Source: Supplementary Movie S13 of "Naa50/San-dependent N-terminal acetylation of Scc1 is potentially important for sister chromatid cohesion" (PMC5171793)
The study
The authors use Drosophila wings, embryos and cultured S2 cells to ask what the N-terminal acetyltransferase Naa50/San does in mitosis, and whether its role involves Scc1, a subunit of the cohesin complex that holds sister chromatids together.

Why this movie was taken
It is one condition in a set in which cells carrying an empty plasmid, wild-type Scc1 or mutant Scc1 are filmed after control or san RNAi. Here, live S2 cells were transfected with wild-type Scc1 (pHW plasmid) and treated with control RNAi (the methods give dsRNA against GFP as the control) for 96 h; San is not targeted. Cells stably express GFP-Histone H2B (chromosomes; green in the merge) and α-Tubulin-mCherry (microtubules; red in the merge). The three panels are unlabelled; judging from the merge, left is tubulin in grey, middle is histone in grey, right is the merge. Maximum projections of 5 planes 0.8 µm apart, one every 30 s; the printed clock (h:min:s) runs from 00:00:00 to 00:57:30. No scale bar is visible.

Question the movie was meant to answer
How do the chromosomes and microtubules behave over time in a mitotic control-RNAi cell transfected with wild-type Scc1?

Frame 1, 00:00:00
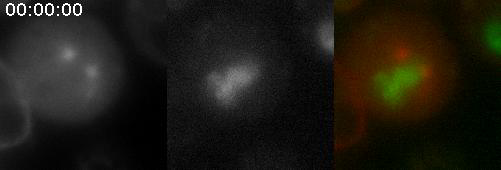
This S2 cell is in early mitosis, probably at the start of prometaphase, with its spindle still unbuilt. H2B marks chromatin already condensed into a compact, lobed mass rather than a smooth round nucleus, and α-tubulin concentrates at two small foci, most likely centrosomes nucleating asters. The foci sit fairly close together along one side of the chromosomes instead of facing each other across them, and no clear spindle fibres join them; the rest of the tubulin is a diffuse haze, probably largely unpolymerised subunits plus out-of-focus light. That haze is as strong over the chromatin as around it, whereas an intact nucleus in a companion control cell shuts much of it out, so the nuclear envelope is probably already leaky. Drosophila mitosis is semi-closed: openings in the envelope near the poles let microtubules in while membranes persist [PMC6003134].

Normally, motors push the centrosomes apart while microtubules from the poles and around chromatin capture kinetochores, so sister pairs come under opposed pulls and align. Cohesin, whose Scc1 subunit closes its ring, holds sisters together against that pull. Once the checkpoint is satisfied, the APC/C frees separase to cut Scc1, and sisters part.

Naa50/San acetylates protein N-termini, and the study asks whether its mitotic role runs through Scc1. Here San is left intact and wild-type Scc1 is added, so this cell is a reference: can it align its chromosomes, hold sisters together until anaphase, and then separate them on time?

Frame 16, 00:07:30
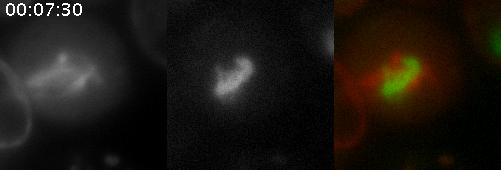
The cell is in prometaphase and building its spindle, with microtubules growing into the chromosome region. Tubulin fibres run from both foci alongside the chromatin by 2–2.5 min, and tubulin over the chromosomes climbs from level with the surrounding haze to about a third above it by 5 min. This supports a nuclear envelope already open, at least near the centrosomes. The fibres thicken into bundles by 7.5 min, probably as kinetochore fibres form.

The two foci have not moved to opposite sides. Instead, one long bundle extends away from both, toward the neighbouring cell, while the nearer focus sits off to the side of it. A spindle end may thus be forming without a centrosome at its tip; S2 cells stripped of centrosome components still build working spindles, using microtubules that grow from kinetochore regions [PMC9323100].

The H2B mass splits into two lobes joined by a narrow waist, then gathers into a notched, oblique bar. This reshuffling probably reflects early captures and uneven pulls. It is too early to call it a metaphase plate, and no sister separation is visible.

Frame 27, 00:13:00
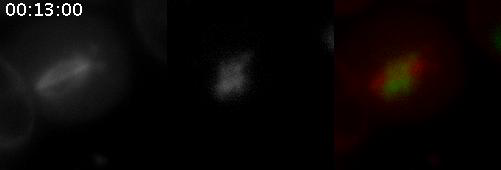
The cell has gathered its scattered bundles into a bipolar, spindle-shaped array and is starting to centre its chromosomes in it. At 8.5 min tubulin forms an open frame around the chromatin. From about 11 min the bundles run close together and taper at both ends, one end near the neighbouring cell, probably through motor-driven crosslinking and pole focusing.

The focus farther from the neighbour resolves into two points at about 8 min, so three small foci are visible until 10.5 min. This may be an extra centrosome, or a centrosome that has split. The focus first nearest the neighbour shifts toward the spindle's far half and blurs into it by 11.5 min, while the other two stay just outside the far end. No distinct focus caps the end near the neighbour, which supports, without proving, the earlier guess that this pole formed without a centrosome.

The chromosomes lag behind. Between 9.5 and 12 min, H2B stretches into an oblique mass, with an arm reaching toward the far pole, so some chromosomes are probably not yet stably bioriented. By 13 min most chromatin is a more compact block between the poles, with a faint remnant of the arm. The signal is blank at 12.5 min and dim in both markers at 13 min, which is imaging rather than chromatin or microtubule loss. This is late prometaphase at most, without visible sister separation.

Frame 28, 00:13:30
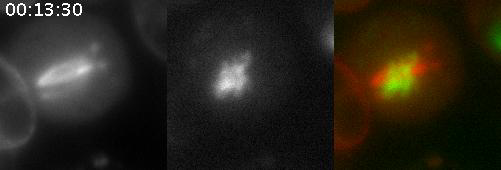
The cell is still in late prometaphase, and neither spindle nor chromosomes visibly reorganise in these 30 seconds. Tubulin and H2B both brighten again, in neighbouring cells too, with their layout unchanged, which confirms that the dimming at 13 min was an imaging effect.

The clearer signal shows what remains unfinished. The H2B mass sits between the two tubulin-rich spindle ends but is ragged and notched, and its arm toward the far pole is still there, so the "faint remnant" in my last note was mostly the dimming. Some chromosomes probably still lack balanced pulls from both poles. Two small tubulin foci, probably both centrosomes, lie at the far spindle end, one just off its tip and one farther out to the side, while the end near the neighbour still shows no distinct focus. A fainter bundle runs beside the main spindle there, perhaps fibres not yet gathered in. Sister separation is not visible.

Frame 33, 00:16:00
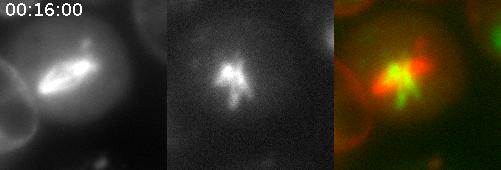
The cell is consolidating its spindle and drawing its chromosomes toward the middle, moving from late prometaphase toward metaphase. The fainter tubulin bundle beside the main spindle is absorbed between 13.5 and 14.5 min, supporting the earlier idea that it was ungathered fibre. The spindle then becomes a fuller, more compact bipolar array, probably through motor-driven crosslinking, though part of the sudden brightening at 16 min may be imaging. Of the two far foci, the closer one moves in to become the spindle's far tip by 15.5–16 min. The outer one now seems tethered to the spindle by a faint strand, so this probable centrosome still lies outside the focused pole.

H2B brightens in a core between the poles while the arm toward the far pole shortens. From 14.5–15 min two chromatin prongs splay out beyond one side of the spindle. These are probably long chromosome arms trailing from kinetochores held inside it. Whether the prongs belong to different chromosomes cannot be resolved, so they are not evidence of sister separation, and no tight plate has formed.

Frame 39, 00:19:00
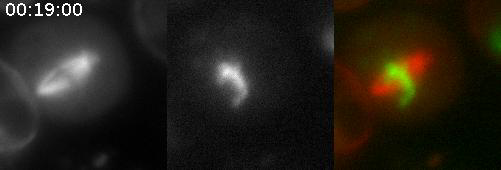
The cell is approaching metaphase: its chromosomes gather into one band across the spindle, and its stray centrosome is drawn in. Between 16 and 17.5 min the two H2B prongs close into a single tail and the arm toward the far pole retracts. By 18–19 min the chromatin forms a continuous curved band across the spindle, as expected if more sister pairs are now pulled from both poles. The band is still bent, with its tail outside the spindle, so alignment looks incomplete. The prongs' closure also argues that they were not separating sisters.

The tubulin focus shortens its distance to the far pole from 16 min and is no longer distinct by about 18.5 min. Dynein probably reels it in along microtubules, as in other S2 work; loss from the imaged planes is less likely given this steady approach. Tubulin now forms two dense half-spindles with a weaker middle where chromatin sits, consistent with kinetochore fibres ending there. The dimming at 19 min affects both markers and is probably imaging.

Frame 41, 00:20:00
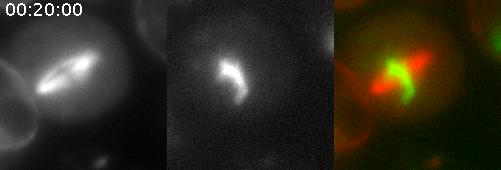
The cell holds its near-metaphase arrangement over this minute. The spindle keeps its length, both poles stay focused, and the chromosomes still form one bent band across it. Opposing pulls on sister pairs are probably close to balanced along most of the band, with cohesin resisting them, though cohesin itself is not labelled here.

The band's tail still curves out beyond the spindle's side, so alignment remains incomplete, or long chromosome arms are simply hanging outside the fibres. H2B looks slightly smoother and denser by 20 min, which could mean the chromosomes are packing closer. However, tubulin had already brightened at 19.5 min and H2B follows with its outline almost unchanged, so most of this is probably imaging recovery, in line with my reading of the dimming at 19 min. No gap opens along the band and no chromatin moves poleward, so there is no sign of anaphase or early sister separation.

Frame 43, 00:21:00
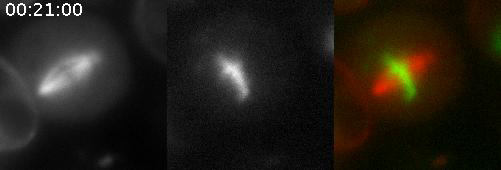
The cell is flattening its chromosomes into something closer to a true metaphase plate. At 20 min the H2B band still bowed, with its concave side toward the pole by the neighbouring cell. By 21 min it is straighter and somewhat narrower, and lies nearly at right angles to the spindle axis. Most of the change is at the ends: the tail swings out of its curl into line with the rest, while the opposite end tapers out past the other side of the spindle.

The spindle keeps its length and both focused poles, so the chromosomes are probably shifting within a stable frame, as kinetochore fibres on each side adjust and forces pushing on the arms even out. This weakens the idea that the tail was a persistently misaligned chromosome and favours arms hanging outside the fibres. Full biorientation still cannot be confirmed, since kinetochores are unlabelled.

The dimming at 21 min affects both markers and is probably imaging, not microtubule loss. No split runs along the band, so sisters still appear held together.

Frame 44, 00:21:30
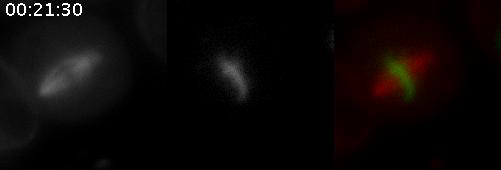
The cell holds its metaphase-like arrangement, with no visible reorganisation of spindle or chromosomes over these 30 seconds. α-Tubulin still marks two half-spindles of the same length and tilt, tapering to the same poles, and the H2B band still crosses between them. Both markers dim sharply, and tubulin in the neighbouring cells fades too, so this is imaging rather than microtubule disassembly or chromatin loss.

The band keeps a gentle bow toward the pole by the neighbouring cell, and its tail still reaches outside the spindle, so the flattening I described at 21 min was only partial. A steady spindle length with chromosomes held at its middle fits poleward pulls being roughly balanced across sister pairs, with cohesin presumably bearing the tension. No gap opens along the band and no chromatin moves poleward, so anaphase has not visibly begun. Whether the checkpoint is still active cannot be told from these markers.

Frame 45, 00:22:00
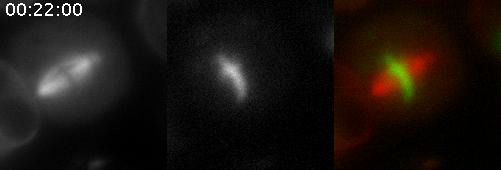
The cell stays in its metaphase-like state, and neither the spindle nor the chromosomes visibly reorganise in these 30 seconds. α-Tubulin and H2B brighten together, as does tubulin in the neighbouring cell, while their layout holds, which confirms that the dimming at 21.5 min was imaging.

With the signal back, the two half-spindles are clearly separated by a tubulin-poor gap where the chromatin crosses, as expected if most kinetochore fibres end at the chromosomes from either side. The H2B band is continuous and still gently bowed, densest inside the spindle and fainter toward both ends, which fits chromosome arms reaching past the fibres. Its slightly crisper outline is probably better signal rather than further compaction.

The poles have not moved apart and no split runs along the band, so sisters still appear held together. The cell is probably still balancing pulls or waiting for the checkpoint to be satisfied, which these markers cannot distinguish.

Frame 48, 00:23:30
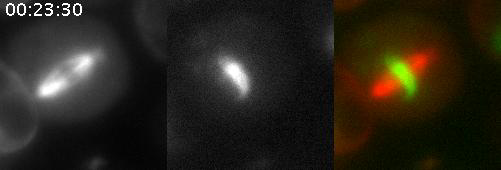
The cell is still in metaphase and appears to be gathering its chromosomes into a more compact plate. The H2B band becomes shorter and thicker, most clearly between 22.5 and 23.5 min, as its tail draws in toward the spindle and its core fills out. Both markers and the background brighten, which can exaggerate the thickness but should not shorten the band, so the shortening is probably real. Chromosome arms may be pulling in closer, or the plate may be tilting relative to the view.

α-Tubulin still marks two dense half-spindles, with thinner strands along the sides linking them past the chromatin. These are probably interpolar microtubules, which in other cells brace the two halves against each other. Pole-to-pole length is unchanged.

A thicker band could also come from sisters just starting to part, but H2B shows no split and no chromatin moves poleward. Anaphase is therefore not visible, and sisters still appear held together.

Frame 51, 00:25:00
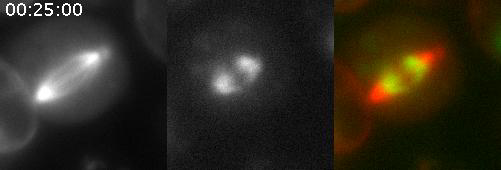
The cell has entered anaphase: the sister chromatids separate and move toward opposite poles. The plate is still one thick band at 24 min. By 24.5 min H2B has opened into a ring with a paler centre, and by 25 min it forms two similar-sized masses. The onset is abrupt and nearly synchronous, as expected when the checkpoint is satisfied and separase cleaves Scc1 throughout the cell, though neither step is labelled. The ring probably forms because kinetochores lead inside the spindle while arms along its sides part last; faint chromatin trailing from both masses fits this.

α-Tubulin retreats into two bright, shortened caps at the poles, while thin strands now span the cleared middle. Kinetochore fibres are probably shortening, leaving interpolar microtubules exposed. The poles are also moving apart: the spindle, steady through metaphase, lengthens by roughly 15% between 23.5 and 25 min. Each chromatid set therefore gains about as much from its pole moving outward as from approaching that pole, so anaphase A and B start together.

The thickening up to 23.5 min may therefore have been partly the first loosening of sisters. With San intact and wild-type Scc1 added, this cell kept its sisters together until a coordinated separation.

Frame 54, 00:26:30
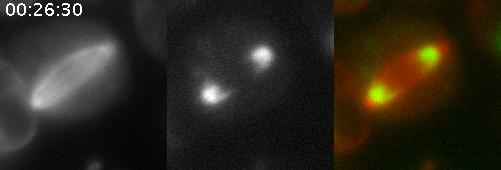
The cell is in full anaphase, and its two chromatid sets keep moving apart by both routes: toward the poles and with the poles. The gap between the H2B masses roughly doubles, opening fastest by 25.5 min and more slowly after. The spindle lengthens by a further tenth to a fifth, so anaphase B continues alongside anaphase A, probably as motors slide antiparallel interpolar microtubules apart.

The dense polar tubulin caps shrink and fade as chromatin reaches the poles, consistent with kinetochore fibres shortening. The remaining fibres bow out into a fuller barrel between the chromatid sets, the likely framework for a central spindle, though no distinct midzone band or furrow is visible.

H2B rounds into two compact, similar-sized masses. A short tail trails inward from the one near the neighbouring cell, probably long chromosome arms following their kinetochores. No chromatin bridge or stranded chromosome is visible, so separation looks clean at this resolution, as expected for this control.

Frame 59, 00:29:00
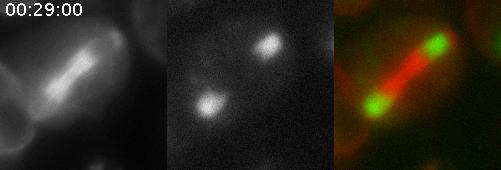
The cell is moving from anaphase into late anaphase, rebuilding its spindle as a central spindle while the chromatid sets keep separating. The fibres of the barrel draw together from about 27.5 min, and by 29 min α-tubulin forms a dense bundle between the chromatin masses, narrowed at its middle. Antiparallel microtubules are probably being crosslinked there, as PRC1-family proteins and centralspindlin do in other cells. The cell's free flank, smooth until now, begins to dip slightly from about 28.5 min, which may be the first furrowing and could help narrow the bundle.

The H2B masses move apart by roughly another third and the poles spread further, so anaphase B continues, probably by microtubule sliding. Tubulin fades around the poles, leaving a small focus beyond the far chromatin, probably the centrosome drawn in earlier. The neighbour-side pole shows no such focus, again consistent with no centrosome there.

The trailing tail shortens into its mass, supporting long arms rather than a bridge. Both masses broaden and their peaks dim while the total H2B signal stays nearly steady, so the chromatin is probably beginning to loosen rather than bleaching.

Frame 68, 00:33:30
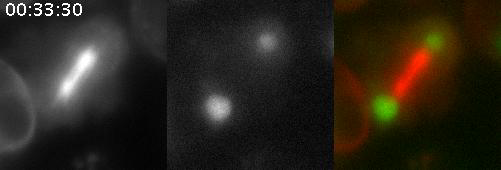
The cell is passing from late anaphase into telophase with its central spindle compacted into a single tight rod and a furrow probably attempting to form. α-Tubulin finishes narrowing by about 29.5–30 min and then holds its width while the rod brightens, so antiparallel microtubules are probably still being bundled and crosslinked. The cell's free flank becomes indented from 29.5 min, most deeply at 32–32.5 min, between the rod's middle and the neighbour-side chromatin, with the tubulin haze bulging beside it. The dip is already shallower at 33.5 min. The opposite flank is hidden by other cells, so a contractile ring cannot be confirmed; early-telophase S2 cells show both a starting furrow and surface bulges [PMC6003134].

Chromosome separation slows: the H2B masses gain only about a tenth more distance by 31–32 min, suggesting that spindle elongation is nearly finished. Between 32 and 33 min the far mass abruptly dims and blurs, its nearby tubulin focus disappears, and the projected distance shortens. That end has probably tilted out of the imaged planes, rather than losing chromatin or being pulled back. Before this, both masses had spread over more area with lower peaks and nearly unchanged total signal, consistent with slow decondensation, though a changing view could add to it.

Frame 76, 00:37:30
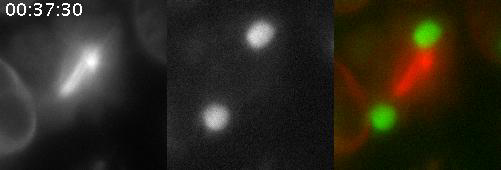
The cell continues through telophase, and a centrosome apparently travels from the far pole to the inner, midzone-facing side of its chromatin. A tubulin focus reappears at 34.5 min on the outer side of the far chromatin, where one was last seen at 32 min, passes beside the chromatin by 35 min and settles against the rod's far end by 36.5 min. Faint fibres fan out from it by 37.5 min, as from an aster. In a companion control cell both polar foci make the same journey, and in mammalian cells centrioles commonly move along the re-forming nucleus toward the intercellular bridge [PMC2893098].

Meanwhile the far H2B mass returns to focus and swings off the spindle axis, bringing the two masses about a fifth closer in projection by 35 min; they regain the lost distance by 37.5 min. The neighbour-side mass fades and then recovers by 37 min. The cell is probably rocking through the imaged planes. Both sets are round by 37.5 min, without a bridge or stranded chromatin, and the far one is at least a third larger in area than at 27 min with no loss of total signal, so some decondensation is likely.

The rod keeps roughly its length but dims and widens, and a gap separates its neighbour-side end from the chromatin, so its microtubules may be loosening. The dip in the free flank nearly disappears at 35–35.5 min and returns only weakly, so any furrow has relaxed or turned out of view.

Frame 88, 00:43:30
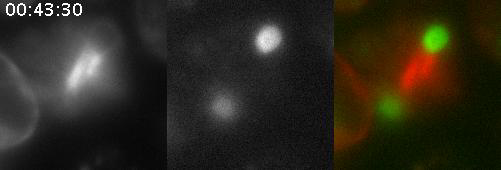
The cell remains in telophase, and its central spindle loses its single-rod form while the two chromatid sets come closer in projection. The α-tubulin focus at the rod's far end stretches into a short oblique bar by 39.5 min, then swings in beside the rod. By 43.5 min two short, nearly parallel bundles lie side by side. The focus that came in from the pole was probably a centrosome, so the bar may be microtubules growing from it or captured by it, although fibres splaying from the rod could add to it.

The main rod also shortens, and the distance between the H2B masses falls steadily by about a sixth. Anaphase B has therefore probably ended; the daughter nuclei may be drifting back as the spindle remodels, but tilt could explain much of this. The neighbour-side H2B mass repeatedly dims and blurs, as when moving out of focus, so its final fading is not evidence of decondensation, and the far set does not swell further. No bridge is visible. The cell's free flank smooths out completely by 43.5 min, with no furrow or midbody distinct, so the earlier indentation has not progressed on the visible side.

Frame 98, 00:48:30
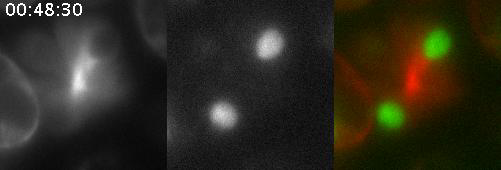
The cell is still in telophase, and its two side-by-side microtubule bundles merge into one slimmer rod that forks at the far end. They draw together from about 44.5 min, and by 48.5 min the rod is about a third narrower. Its core is as bright as before, brightest about midway between the chromatid sets, where surviving antiparallel fibres would be expected. The outer parts are probably disassembling while crosslinkers protect the overlap. This could be a maturing midbody, but the free flank is smooth and no furrow is distinct, so cytokinesis remains unproven.

At the fork, faint fibres curve around the far chromatin, which sits in a darker round patch of the tubulin haze. This may be a nuclear envelope re-forming and excluding tubulin, although compact chromatin alone could do so.

The neighbour-side H2B mass stays blurred until 46 min, then sharpens, supporting a focus shift. The masses' distance changes little until the last minute, then grows slightly, so much of the earlier approach was probably tilt. Neither set shows a bridge, and the far one keeps its size.

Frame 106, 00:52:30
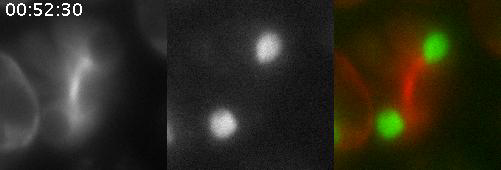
The cell remains in telophase, and its central spindle becomes one thin, bowed strand reaching almost from one chromatid set to the other. From about 50 min the α-tubulin rod slims and extends toward the neighbour-side chromatin, while its fork at the far end narrows. By 52.5 min it is dimmer and clearly longer. The H2B masses gain only about a twentieth in separation, so resumed anaphase B cannot explain most of this; the rod probably levels into the imaged planes, or its microtubules regrow. My earlier reading that its outer parts were disassembling is therefore weakened.

Squeezing by a contractile ring could also thin the rod, but the free flank is still smooth and no furrow or midbody is distinct. Around 50–51 min the neighbour-side chromatin lies in a rounded, tubulin-poor patch like the one seen at the far set, which fits a re-forming nuclear envelope but does not prove it. By 52.5 min diffuse tubulin spreads beside that chromatin, perhaps new interphase-like microtubules. Neither chromatin set swells further, and no bridge is visible.

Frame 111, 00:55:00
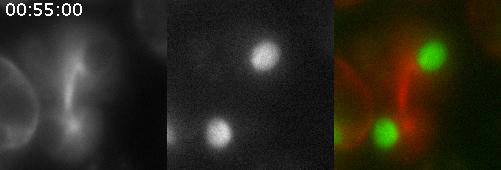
The cell is late in telophase: it begins to pinch between the two chromatid sets as its microtubules organise separately beside each. An indentation appears in the free flank by 53.5 min and deepens steadily to 55 min, setting off a rounded neighbour-side lobe. It lies about level with the narrow gap that opens between the central strand and the neighbour-side tubulin. This is probably a cleavage furrow, a second attempt or the first seen clearly, although the opposite flank is hidden and cell shape changes could contribute.

The diffuse α-tubulin next to the neighbour-side chromatin sharpens from about 53.5 min. By 54.5 min it is a small focus with short fibres radiating from it. This supports new microtubule growth in the future daughter. The focus may be a centrosome, which would weaken my inference that this pole lacked one, although fibres splaying from the strand's tip could look similar. The remaining strand shortens and dims, as central microtubules would if they were disassembling.

Around the far chromatin the tubulin-poor patch becomes rounder and clearer, and wider than the H2B mass, strengthening the case for a re-forming nuclear envelope. The far mass has grown slightly since 52.5 min. Both sets shift together with their separation unchanged, so anaphase B has not resumed.

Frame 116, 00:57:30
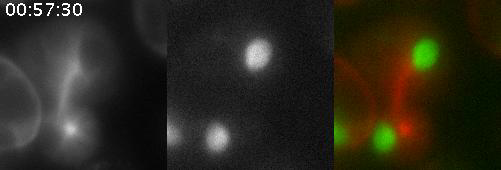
The cell ends the movie in late telophase, pinching further on its free flank and shifting its microtubules toward the future neighbour-side daughter. The indentation deepens to 57.5 min, leaving a rounded neighbour-side lobe joined to the rest of the cell by a narrower waist where the central strand meets it. A furrow is therefore probably advancing, but the other flank is hidden and no midbody is distinct, so completed cytokinesis is unproven.

In that lobe the α-tubulin focus becomes a brighter, compact point with surrounding haze, while the central strand loses contrast and blurs into a broader, bowed band. Central fibres may be disassembling while a new aster grows, though defocus could add to the strand's blur. The focus's persistence favours a centrosome over splayed fibre ends, further weakening my inference that this pole lacked one; it may have been hidden, or arrived later.

The far chromatin keeps its tubulin-poor surround, consistent with a re-forming envelope. It now covers at least half again its area at 27 min with no loss of total signal, so it has partly decondensed. The masses change separation by only a few percent.

Overall, this control cell built a bipolar spindle, aligned its chromosomes, and kept sisters visibly together until synchronous separation at about 24.5 min, without visible bridges or stragglers. One cell cannot show whether added Scc1 affects timing.

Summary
A dividing cell uses microtubules to pull sister chromatids to opposite poles, while cohesin holds sisters together until all can part at once. This S2 cell began with condensed chromatin and two tubulin foci close together on one side of it (0 min). Microtubules ran alongside the chromosomes by 2–2.5 min and gathered into a bipolar array by 11–13 min, and an outlying focus was later drawn toward the far pole (16–18.5 min). The chromosomes formed a bent band by 18–19 min, which straightened and became more compact by 23.5 min. Sisters separated abruptly between 24 and 25 min, probably as separase cut Scc1, although neither is labelled. Chromatids approached the poles while the poles themselves moved apart, both from the start of anaphase. The remaining fibres formed a central bundle by 29 min and a tight rod by 30 min. The free flank indented at 29.5–32.5 min, relaxed, and indented again from 53.5 min to the end. The rod was remodelled and faded by 57.5 min, as a tubulin focus appeared beside the neighbour-side chromatin. The chromatin partly decondensed, and completed cytokinesis was not established.

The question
The movie answers this clearly up to chromosome separation, but only partly for mitotic exit. The chromosomes are drawn from a lobed mass (0 min) into a band (19 min) and a compact plate (23.5 min) on a bipolar spindle. They stay visibly together, then separate in near synchrony at 24.5–25 min into two similar masses without visible bridges or stragglers (26.5 and 37.5 min). Microtubules go from kinetochore-fibre-like bundles to a central spindle that later fades (29–57.5 min). Kinetochores are unlabelled, so biorientation and individual sister cohesion are inferred. One control cell cannot show what San or added Scc1 contributes; that needs the companion conditions and many cells.

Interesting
First, the spindle became bipolar although both early foci lay on one side. Three foci were visible at 8.5–10.5 min, none at the neighbour-side pole, and two stayed near the far end. The neighbour-side pole may have formed without a centrosome, or hidden one. Confidence is low to moderate, because a focus appeared there late; filming from prophase with a centriole marker would decide.

Second, the far focus moved from the outer side of its chromatin to the midzone-facing side at 34.5–36.5 min, and a late focus appeared on the midzone-facing side of the other set (53.5–57.5 min). Both polar foci make this move in a companion control, so a centrosome moving around the re-forming nucleus is likely for the far set. The neighbour-side focus was not seen to travel; centriole and EB1 markers would test it.

Third, the first indentation came 5–8 min after anaphase onset but was gone from the visible flank by 43.5 min, and a second appeared about 29 min after onset. In an empty-plasmid control, both flanks furrowed within about 10 min of anaphase and stayed furrowed. Cytokinesis here may have stalled and restarted, perhaps from phototoxicity, or rocking may have hidden a continuing furrow. Confidence is low to moderate; membrane and myosin markers, longer filming and lower light would test this.

